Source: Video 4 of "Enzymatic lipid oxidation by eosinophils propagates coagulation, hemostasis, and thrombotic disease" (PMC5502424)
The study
The authors compare normal mice with mice lacking eosinophils (ΔdblGATA1, BALB/c background) to test whether these white blood cells play any part in clotting, bleeding and thrombosis after vessel injury.

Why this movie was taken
It is one of four intravital videos of the carotid artery in anaesthetised wild-type or ΔdblGATA1 mice. Isolated mouse platelets were labelled with a green fluorescent dye (carboxyfluorescein diacetate succinimidyl ester) and injected through a jugular vein catheter. Filter paper soaked in 10% ferric chloride was laid on the contralateral carotid for 3 min and removed, then the vessel was filmed by wide-field fluorescence microscopy with a 20x water-immersion objective. Green shows labelled platelets; other cells are not labelled. Single panel, scale bar 200 µm. The caption says only "Video 4": genotype and time after injury are not stated. From the file order it is probably a ΔdblGATA1 mouse, possibly at a later time point, but this is unsure. No clock is printed and the frame interval is unknown.

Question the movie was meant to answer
How do labelled platelets behave at the injured vessel wall, and does this depend on eosinophils?

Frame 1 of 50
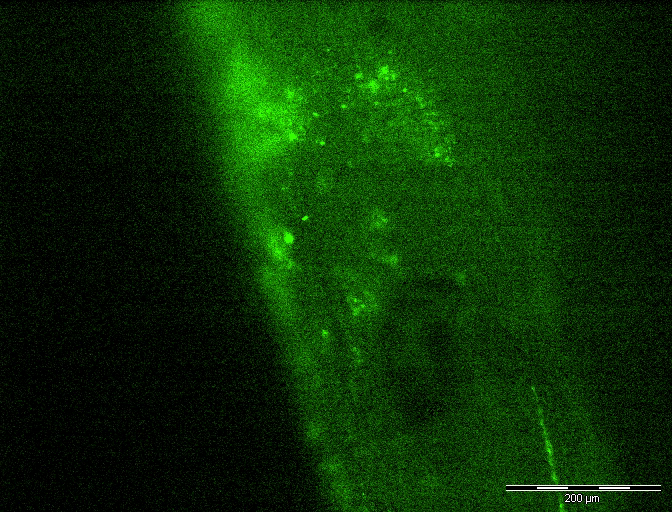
A ferric chloride-injured mouse carotid artery is being tested for its ability to hold platelets at its wall. Intact endothelium normally keeps platelets quiescent with nitric oxide and prostacyclin while arterial flow sweeps them past. From other work, ferric chloride strips or damages this lining by oxidation and exposes adhesive and procoagulant surfaces (PMC4116643). Platelets tether through GPIb and von Willebrand factor, activate through collagen receptors and thrombin, recruit others with ADP and thromboxane, and bind each other through αIIbβ3 and fibrinogen. Eosinophils might add procoagulant membrane or tissue factor, so their absence could limit thrombin and thrombus growth; the genotype here is not confirmed.

Labelled platelets already occupy scattered patches across the artery, from single specks and clusters 10-20 µm wide to a wall cluster about 40 µm wide, including an arc of small deposits upstream or downstream of the others (flow direction is unknown). They probably mark adhesion sites, though one frame cannot separate attached from passing cells. Diffuse signal along one wall may be out-of-focus platelets or tissue autofluorescence, and the thin line near the opposite wall could be a fibre or a fast-moving cell's streak. No labelled mass fills the lumen, but unlabelled host platelets, red cells and fibrin are invisible, so a larger thrombus cannot be excluded.

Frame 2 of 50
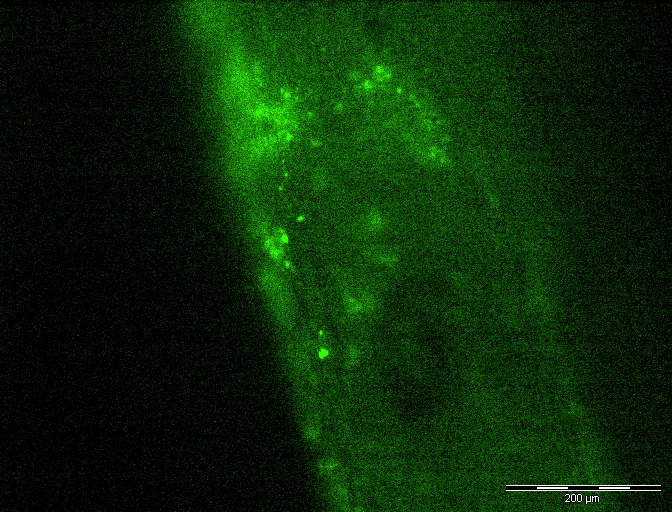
The injured wall is holding most of its labelled platelets against arterial flow. The arc and the larger wall-side clusters keep their arrangement while shifting together by about 5 µm, as deposits fixed to a wall moved by pulse or breathing would. This strengthens the case for adhesion, probably now stabilised by αIIbβ3-fibrinogen bonds. Central deposits look softer and wall-side ones crisper, which fits a slight focus change rather than platelet loss or growth. Two small specks just beyond the large wall patch, barely visible a frame ago, sharpen for the same reason and are not new arrivals.

Near the diffuse-signal wall, a bright body about 10-15 µm across appears just beside a speck that was already there. Nothing comparable lay at that spot before, so focus does not explain it. The body is too large for one mouse platelet, even allowing for glare, so it is probably a small aggregate that has been captured or is passing. One frame cannot tell which.

The thin line near the opposite wall is gone, favouring a fast-flowing labelled cell or aggregate over a fibre. If so, blood is still moving there and the artery is not fully occluded.

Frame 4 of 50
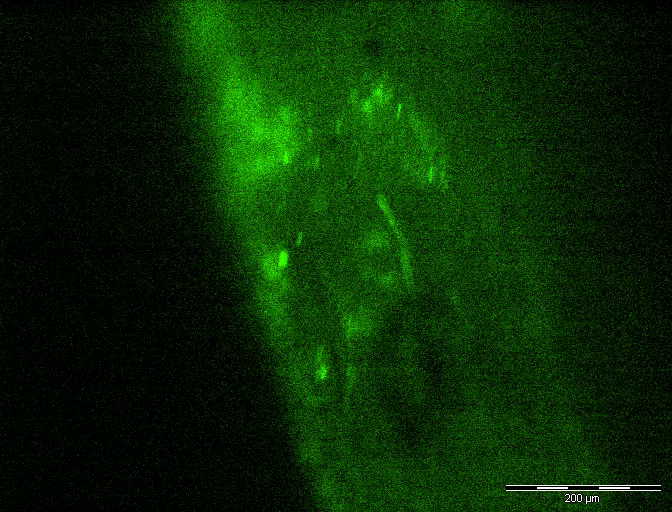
The injured wall keeps its platelet deposits while blood still moves past them. The arc, the wall clusters and the central deposits were carried together about 33 µm along the artery and had already begun to swing back, leaving a net shift of about 26 µm. Single specks are now drawn out in that same direction, so the wall itself was moving during the exposure, probably from pulse or breathing, and the platelets were not rolling or detaching.

The bright body beside the older speck has stayed with it through this excursion, which favours capture over passage. It is smeared like its neighbours, and its total signal has changed little, so there is no clear sign that platelets have left it.

A curved streak about 120 µm long passes the central deposits, far longer than the wall's own blur and along a different path, so it is probably a labelled platelet or small aggregate carried by flow. Its curve could reflect flow bending around an unlabelled thrombus, but this is a guess. The lumen remains at least partly open, and no deposit has clearly grown.

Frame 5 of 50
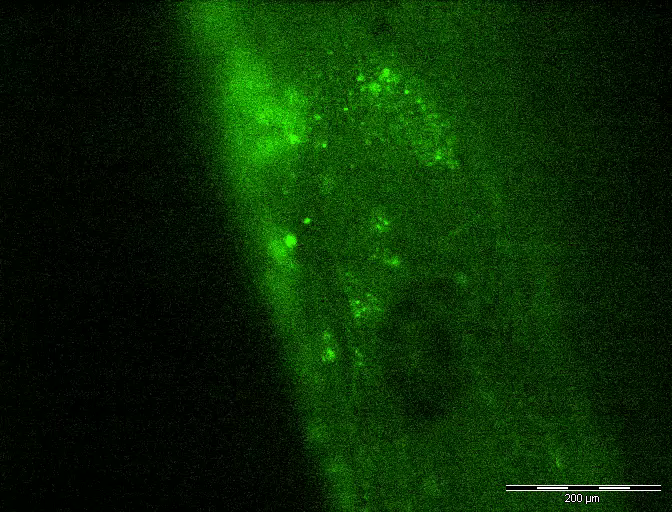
The injured wall still holds its labelled platelets, and now that it is nearly still during the exposure they can be seen in detail. The arc, wall clusters and central deposits have all moved back together by about 25 µm along the artery, close to where they started, with their spacing unchanged, again as fixed deposits would on a pulsing or breathing vessel. The drawn-out marks are now round specks. The central deposits resolve into loose groups of a few specks each, probably single platelets or tiny clumps among unlabelled host platelets.

The bright body keeps its place beside the older speck, which strengthens the case for firm capture. It is compact, about 15 µm across and as bright as before, so it is neither growing nor shedding platelets.

The long curved streak has gone while the deposits around it remain, as expected for a platelet or aggregate carried by flow. No deposit has clearly grown or broken away, so adhesion is stable over this interval.

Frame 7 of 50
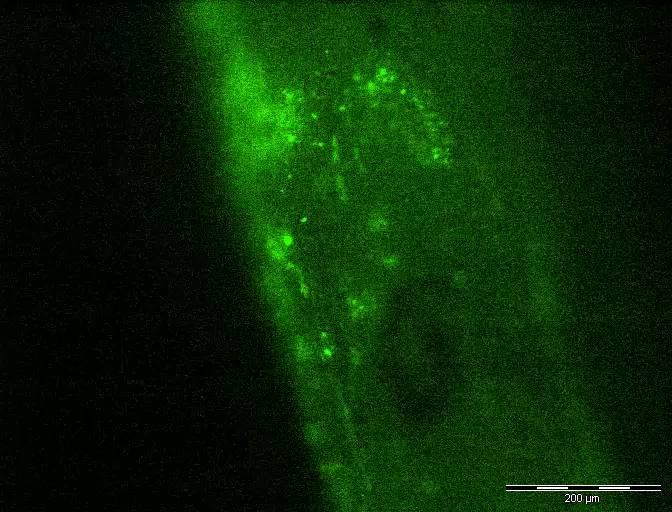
Blood is carrying a burst of labelled platelets past the injury while the wall keeps its earlier deposits. A frame ago several streaks crossed together, the longest about 100 µm, between the wall clusters and the central deposits. Now shorter ones of about 30-40 µm run parallel in the gap between the large wall patch and the arc, and a fainter one lies farther along. The attached specks stay compact, so these are probably platelets or small aggregates in flow, and this part of the lumen is still open.

The captured bright body holds its place. From the cluster behind it, a wavy strand about 50 µm long now extends away from the large wall patch. Its base coincides with the deposit, so it may be a string of platelets pulled out by shear, though platelets sliding past could look similar. If it is tethered, flow runs from the arc toward the central deposits.

The small specks just beyond the large wall patch are clear again, as they were before, while the central deposits have softened. They were there from the start, so this is focus and not new adhesion. No large thrombus growth or shedding is evident.

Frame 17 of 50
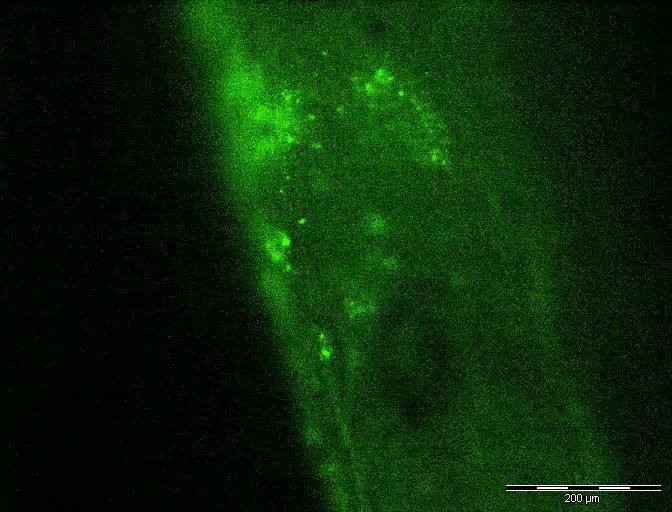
The injured wall has kept its platelet deposits through repeated pulse or breathing movements without adding to them. Each time the vessel returns to nearly the same position, the arc, wall patch, captured bright body and central deposits are in their earlier places and about as bright as before. Bonds to the wall and between platelets are probably holding against shear, with little net recruitment of labelled platelets.

New arrivals paused here and left. At frame 8 a body about 15 µm across lay just beyond the far end of the wavy strand's former path; one frame later it was gone. The strand had vanished too while the speck at its base stayed, so it was either platelets sliding past or a fragile string that broke. At frame 10 two compact, unstreaked bodies of 13-17 µm, beside the arc and among the central deposits, appeared for a single frame. A platelet-sized speck near the wall patch lasted two frames (11-12). These are probably platelets and aggregates moving slowly or tethering briefly at the wall without firm adhesion.

Faster cells left streaks in the gap between patch and arc and near the opposite wall, so both parts of the lumen remain open. The faint line farther along stays in one place and is probably a wall fibre or fold; its brightening now is probably a passing cell running along it.

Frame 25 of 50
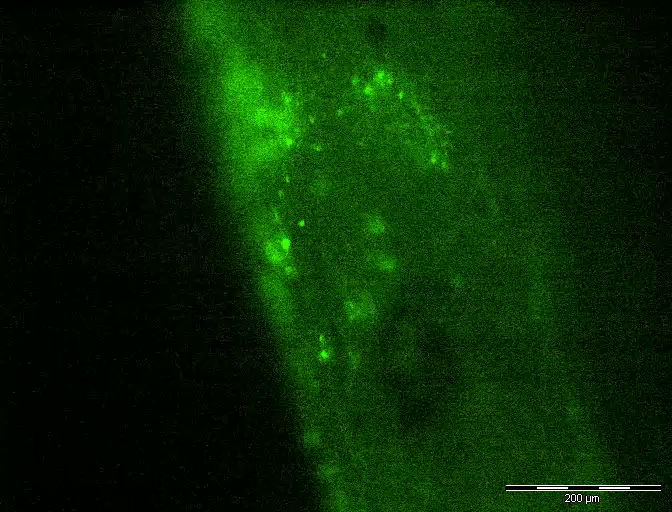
The injured artery still carries blood through its lumen while its wall neither gains nor loses much labelled platelet material. Long streaks crossed briefly, along the gap beside the large wall patch, over the arc and near the opposite wall. Most were roughly 130-290 µm long and ran close to the vessel axis while wall-attached specks stayed far shorter, so these are probably fast-flowing platelets or small aggregates; a still longer trace in the gap may be two following each other. Broader streaks may be larger aggregates or out-of-focus cells.

Three of them (frames 21, 22 and 24) crossed the area inside the arc and did not go round it, the last bending outward only beyond it. If the arc rims an unlabelled thrombus, that thrombus does not block the whole depth of the lumen.

None left a lasting deposit. The arc, captured bright body and central clusters keep their arrangement, so adhesion outlasts the passing traffic and net capture remains low. A faint elongated speck now lies between the wall patch and the next wall cluster, where small specks already sat; it could be tethering, sliding or blurred by motion.

The faint line farther along has returned to its usual low level in the same place, which fits a fixed wall structure.

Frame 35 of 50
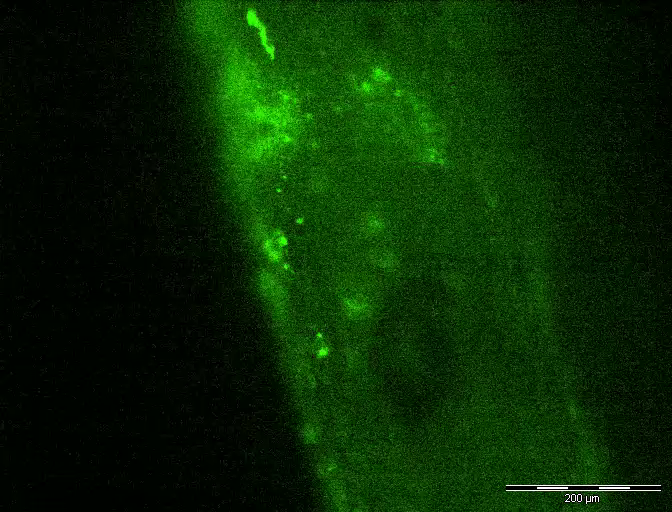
The injured wall still keeps its old platelet deposits and lets most passing ones go. Aggregates and platelets crossed near the central deposits and repeatedly through the corridor beside the large wall patch, so this part of the lumen remains open. Their streaks ranged from about 80 µm to more than 200 µm, the longest a pair side by side at frame 28, and each was gone a frame later.

One arrival stayed slightly longer. At frame 32 a second aggregate, about 10-13 µm across, sat against the captured bright body. A frame later a similar one touched the neighbouring older speck, about 27 µm away, and by frame 34 the original pair was alone again. It may be one aggregate that shifted or two in succession; either way, contact with settled platelets did not become firm adhesion.

The streak now entering beside the patch is thick, bright and wavy while wall specks stay compact. It is probably an aggregate tumbling in slower near-wall flow, although a strand briefly tethered there could look alike.

The faint elongated speck near the wall cluster has gone, which fits sliding or weak tethering.

An oval dim area, about 100 by 190 µm, persists beside the central deposits and moves with the vessel. It could be unlabelled thrombus rich in light-absorbing red cells, or a structure in the wall or overlying tissue.

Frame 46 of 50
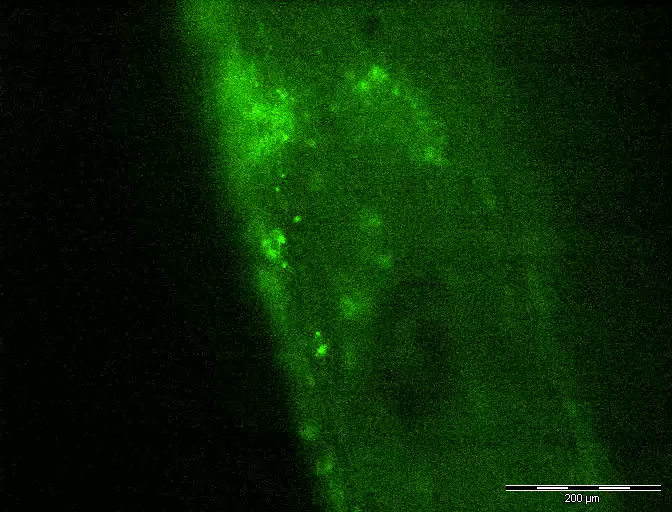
The injured artery still carries platelets and small aggregates past a wall that holds its old deposits and keeps almost no new arrivals. The thick wavy body beside the wall patch has gone without leaving a deposit, which argues against a lasting tether. Another compact body, about 13 by 24 µm, appeared among the central deposits at frame 41 and was gone a frame later. Its lack of a long streak suggests an aggregate moving slowly or pausing briefly near the wall, where any bonds failed to outlast the shear, much like the two that paused at frame 10.

The arc, wall patch and central clusters keep their arrangement. The specks between patch and arc and those farther along the wall sharpen in opposite phases of the vessel's movement, so they probably sit at different depths and only seem to come and go.

At frame 40 two streaks of about 120 µm followed each other along the axis, the second across the dim oval without being dimmed by it, so that platelet probably passed above any absorbing material. The oval moves exactly with the deposits, so it belongs to the vessel or the tissue on it; whether it is thrombus remains open.

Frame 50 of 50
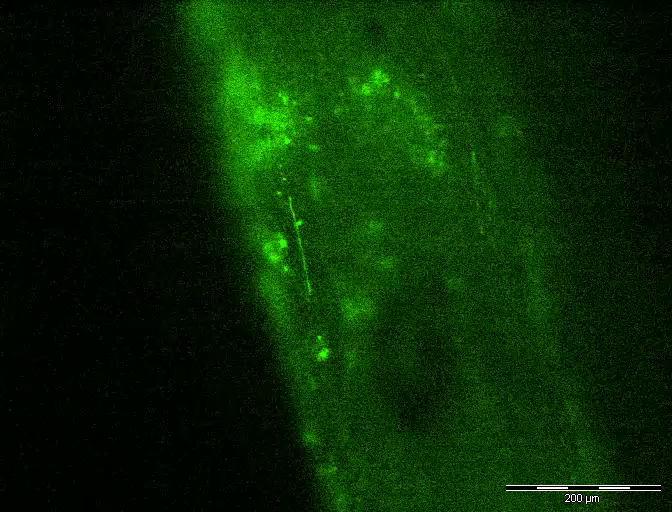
Platelets and small aggregates still stream past the injury as the movie ends, so the artery has not occluded and its wall has gained little labelled material. Several crossed at once at frame 47: a thin, interrupted streak of about 200 µm beside the wall clusters, a thick one of about 120 µm beyond the central deposits, and others near the arc and the opposite wall. All were gone a frame later. Another of about 140 µm now crosses an older attached speck and extends on both sides, so it is more likely a passing cell than a strand tethered there.

One of the frame 47 cells curved along the outer edge of the arc. Such a path would fit a thrombus or wall bulge that deflects flow, but earlier streaks ran straight across the arc, so any obstacle there leaves some of the lumen's depth open.

The old deposits moved about 40 µm along the vessel and returned still attached, their brief elongation coming from wall motion. Stable adhesion with little growth could reflect weak thrombin generation without eosinophils, but the unknown genotype and missing comparison prevent that conclusion.

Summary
The ferric chloride-injured carotid wall holds labelled platelets while arterial flow carries others past it. From other work, platelets tether through von Willebrand factor and are then secured by αIIbβ3-fibrinogen bonds; no molecules are visible here. Without a clock, times are given as frame numbers.

Wall clusters, the arc and central deposits are present at frame 1 and persist to frame 50 with almost unchanged brightness. They move along the vessel and back together, by up to about 50 µm, about every 5-6 frames, probably with breathing, and stay attached. One lasting gain occurs at frame 2, when a body 10-15 µm wide, probably a small aggregate, lodges beside an older speck and stays. Other specks that seem to come and go are changing focus.

Several arrivals pause and leave: compact bodies at frames 8, 10 and 41 for one frame each, a single speck at frames 11-12, and an aggregate that touches the captured pair at frames 32-33. Passing platelets or aggregates leave streaks in at least half the frames, so at least part of the lumen stays open. No large labelled thrombus grows and no major deposit visibly breaks away.

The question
The movie answers the question partly. Labelled platelets behave in three ways: settled deposits stay attached (compare frames 1, 17, 35 and 50), some arrivals pause for one or two frames (10, 32-33, 41), and most pass in flow (4, 20, 47). Pausing is not rare, but only the frame 2 body visibly becomes firm.

Whether this depends on eosinophils is not answered. Genotype and time after injury are unconfirmed and eosinophils are unlabelled. Videos 1 and 2, probably wild type by file order, each show a large labelled mass; passing streaks were detected in five frames of Video 1 and none of Video 2, against 26 here. That contrast fits weaker thrombus formation without eosinophils, whose oxidised phospholipids support thrombin generation in other work (PMC9019515). Different times, display settings or labelled-cell numbers could produce it too, and one vessel per condition is not a comparison.

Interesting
1. Video 3 appears to show this same vessel: the dim oval with its inner pattern, a small dark spot and the lines along the opposite wall all match. There a labelled thrombus about 300 by 200 µm covers the site where only the wall patch and arc lie here, and the arc sits where that thrombus has its outer edge. If Video 4 is later, most of the thrombus was lost and the arc is its remnant, which would suggest unstable platelet bonds; if earlier, the arc marks where it will grow. Confidence is high for the same vessel, low for the order. Timestamps would settle it.

2. The dim oval is present in both videos although the thrombus differs greatly, and it moves with the vessel. It is therefore more likely a fixed structure of the wall or overlying tissue than an unlabelled thrombus. Confidence is moderate; imaging before injury would test it.

3. Some labelled bodies look larger than single platelets, when captured (frame 2), pausing (frame 10) and passing (frame 35). They could be fragments shed upstream or clumps formed during isolation and labelling. Confidence is moderate that they are aggregates, low on their origin. Checking the injected suspension, and filming upstream and in uninjured vessels, would separate these.

4. The vessel makes nine displacements. If each is a breath at roughly 1-2 per second, the movie lasts only about 5-10 seconds, so the absence of growth would say little about thrombus formation. Confidence is moderate for rhythmic movement, low for this timing, because the faster pulse could be undersampled. Timestamps with respiratory and ECG recording would settle it.

